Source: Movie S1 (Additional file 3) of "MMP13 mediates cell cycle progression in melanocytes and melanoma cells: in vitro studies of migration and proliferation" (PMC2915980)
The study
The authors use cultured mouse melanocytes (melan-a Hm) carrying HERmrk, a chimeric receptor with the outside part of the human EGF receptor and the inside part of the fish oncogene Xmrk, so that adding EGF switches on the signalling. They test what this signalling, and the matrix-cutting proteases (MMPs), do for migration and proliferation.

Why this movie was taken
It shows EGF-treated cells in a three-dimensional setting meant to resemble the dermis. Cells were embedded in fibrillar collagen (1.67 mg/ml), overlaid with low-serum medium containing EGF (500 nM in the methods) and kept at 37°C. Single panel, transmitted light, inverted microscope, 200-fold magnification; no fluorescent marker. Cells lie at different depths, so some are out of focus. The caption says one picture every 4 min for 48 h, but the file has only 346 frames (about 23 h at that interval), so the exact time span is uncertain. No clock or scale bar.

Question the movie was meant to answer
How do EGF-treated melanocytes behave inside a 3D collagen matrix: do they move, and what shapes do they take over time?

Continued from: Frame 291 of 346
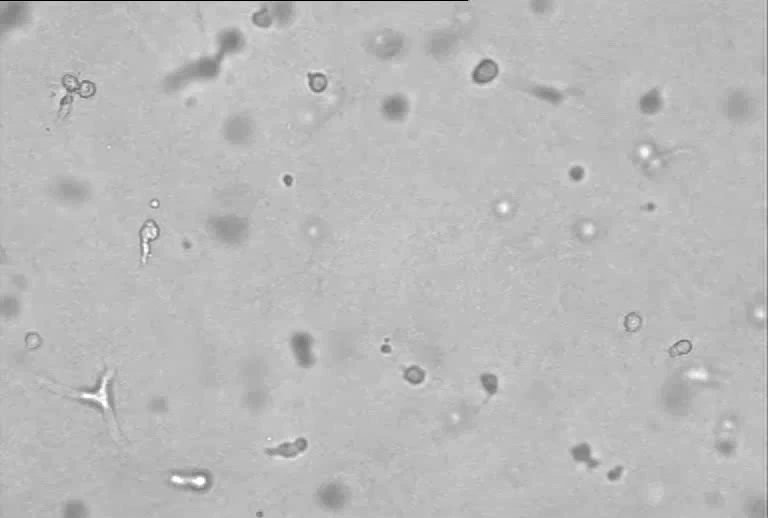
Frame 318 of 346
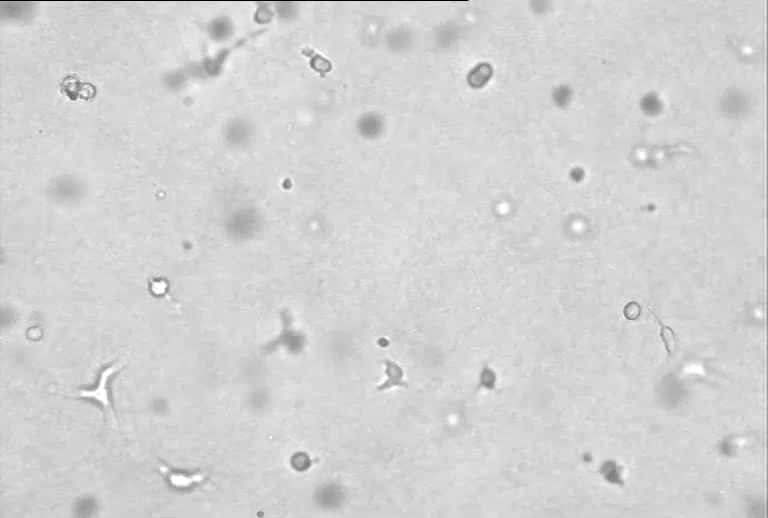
The EGF-treated melanocytes keep turning over their polarity, and the outcome varies from cell to cell. The central cell, now the left-hand traveller, has become persistent: it compacts, re-extends, stretches into a beaded spindle, then pulls into a ball with a thin process still ahead, about two and a half cell widths further on.

At lower right, a cell's bulk flows through a narrow link into its own front swelling and leaves a small piece behind, probably squeezing through a pore. It then draws up onto the fixed remnant of the cell that shrank early in the movie and overlaps it; whether it touches or merely passes at another depth is not visible.

The ball-and-tail cell near the lower edge loses its front and contracts into a ball between its old ends, so its frame 291 step was not sustained. The bright dumbbell regains its waist, then fills in and becomes one armed spindle, which makes division unlikely.

Other cells swap states: the round cell near mid-field and its blurred neighbour grow three and two arms, the compacted cell at right becomes a long-tailed spindle, and an upper-right spindle rounds up. Rounding here is therefore reversible, probably as adhesions are lost and rebuilt.

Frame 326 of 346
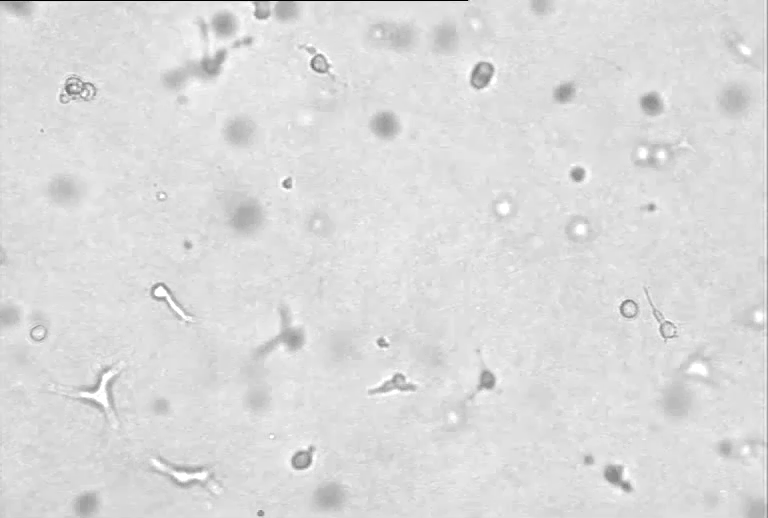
The left-hand traveller starts another step in the same direction, again showing that rounding did not erase its polarity. Its faint process first thickens into a solid arm, then lengthens while the ball behind it shrinks almost in place, so cytoplasm is probably being driven forward before the rear lets go. The nucleus may still sit in the ball, but it cannot be distinguished.

The long-tailed cell at right is at the opposite phase: it draws in its lower tip, rounds and moves slightly toward its upper process, which extends further, marking that process as the front.

Other cells mainly rearrange their grip. The three-armed cell in the lower centre gives up its upper arm, and its body settles between two opposed, lengthening arms. Its neighbour grows opposite thin processes, and the former dumbbell stretches at both ends, all with little travel. The ball near the lower edge loses its small process, stays smooth for a few frames, then buds at a different angle, so it probably chose a new front rather than reusing the old one.

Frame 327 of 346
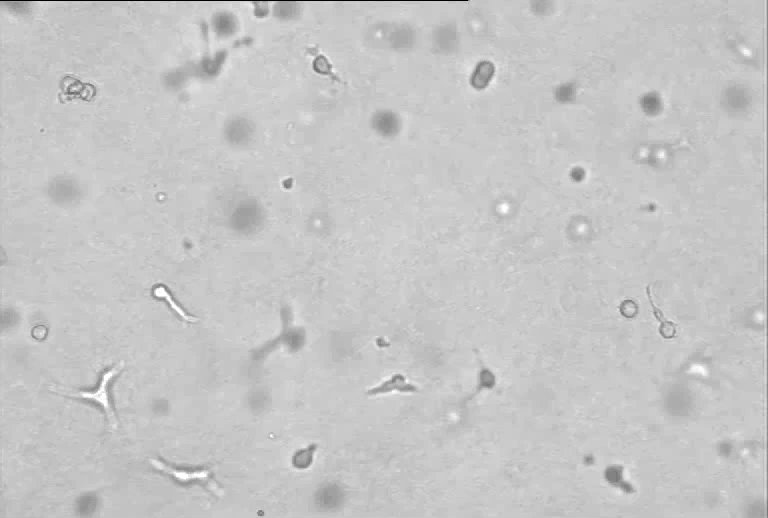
The ball near the lower edge begins to commit to its newly chosen front. Its narrow bud widens at the base, and the smooth body is drawn into a pear shape toward it, with little displacement so far. Cytoplasm is probably entering the protrusion, but whether its tip grips collagen well enough to pull the cell is not yet clear.

The left-hand traveller remains in its extension phase: its tip reaches slightly farther and bends, perhaps following a fibril, while the rear ball stays put. Its front is therefore still gaining ground ahead of rear release.

The long-tailed cell at right loses the short projections around its body and becomes smoother, while its upper process looks more curved, possibly from lower tension. The body does not advance, so that process has not yet proved itself as a pulling front. The upper cell with opposite processes tapers toward its lower one and shifts slightly that way. The lower-left star remains anchored.

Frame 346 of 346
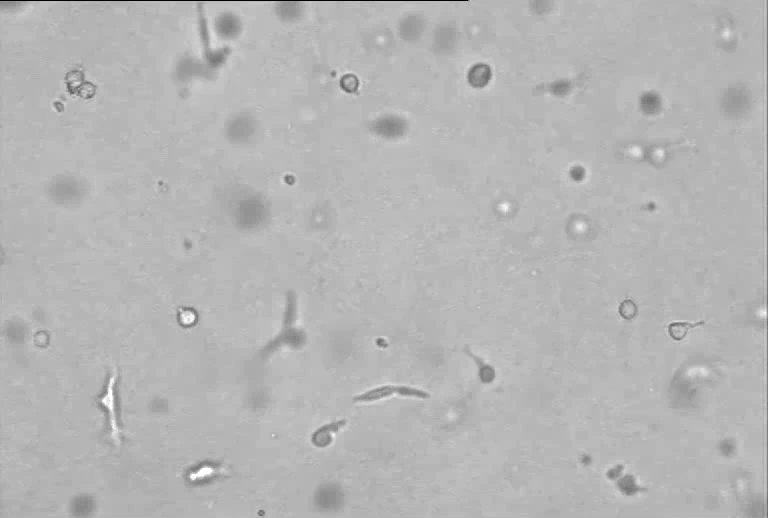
Several EGF-treated melanocytes now complete steps they had been preparing. The left-hand traveller's rear ball empties into its arm, the swelling moves along it, and the cell contracts into a ball near the old front tip, so that tip was gripping. The ball near the lower edge pulls into its bud, rounds up about a cell width ahead, then extends again in a similar direction, so its new front did pull. The upper cell with opposite processes follows its lower one, rounds up and leaves a speck behind, probably a torn-off rear remnant.

Other fronts fail. The long-tailed cell at right withdraws its upper process, pauses round, then grows one toward the side and edges after it. The former dumbbell collapses both ends. The star drops its left arm and becomes a two-ended spindle, while the lower-centre cell stretches into a long, thin spindle.

The movie ends with shapes still interchanging: this supports EGF-treated cells moving by intermittent elongation, pulling and rounding, but without an untreated comparison it cannot show that EGF or MMPs cause it.

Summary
HERmrk melanocytes move through collagen by extending a process, gripping fibrils, probably through integrins, and pulling the body forward, probably by actomyosin contraction. Times assume 4 min per frame and would roughly double if the movie spans 48 h. Frame 1 nearly duplicates frame 346, so it probably shows the endpoint, and its mixed shapes say nothing about the start.

By frame 27 (about 2 h), two cells had already moved about two and a half cell widths. By frame 74 (5 h), one had travelled several more past a stationary neighbour, and a rounded cell had pinched in two (frames 64–66), very probably dividing; its daughters stayed together. At frames 76–96 (5–6.4 h), arms lost their grip, cells rounded up, and new axes arose from side branches. The central cell moved about nine cell widths by frame 140, stayed within about one width until frame 209 (14 h) despite repeated arm growth, then moved about ten widths to the end. Two cells, one from mid-field and one from the lower edge, met near frame 207 and parted by frame 241, after about 2 h. Some round cells barely moved throughout.

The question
The movie answers the descriptive question clearly: many EGF-treated melanocytes move, intermittently and with frequent turns, while others stay nearly in place. Single cells interchange between round, tailed, spindle, branched and hourglass shapes, and shape alone does not predict travel. Frames 2–74, 209–290 and 318–346 best show travel; 76, 95–96 and 184 show failed or redirected fronts; the lower-left star around 250–318 shows branching with little displacement. It answers only partly how they move, because adhesions, nuclei, fibrils and MMP activity are not visible. Without an untreated control, it cannot attribute the behaviour, or the single likely division, to EGF.

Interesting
1. Cells leave pieces of themselves behind. In the central cell, both pieces come from a losing front arm that detaches or draws back and rounds into a small body (frames 233–236 and 281–289); in others a rear knob is left behind (frames 25–29, 54–56, 241–247). Discarding a stuck branch may be a quick way to settle a contest between fronts. I am fairly confident about where the pieces arise, less so about why. Membrane and integrin labels, with myosin inhibition, would test this.

2. Cell bodies pass through nearly stationary waists (frames 32–44, 95, 140, 291). Tight pores may limit nuclear passage; in HT1080 cells in collagen, nuclear deformation and recoil give a similarly jerky advance [PMC6627020]. A contractile ring is an alternative. Confidence is moderate. Imaging nuclei, myosin and fibrils together, while varying collagen density or blocking MMPs, would separate these.

3. One cell alternates between persistent travel and turning in place: the central cell holds position at frames 140–209, then travels at 209–346 and keeps nearly the same direction through rounded pauses after frame 290. Persistence may therefore be a changing state, set inside the cell or by a matrix track it meets, not a fixed property of a cell. Confidence is moderate, from one cell in one plane. Tracking many cells in 3D with fibril imaging and a polarity reporter, with and without EGF, would test it.

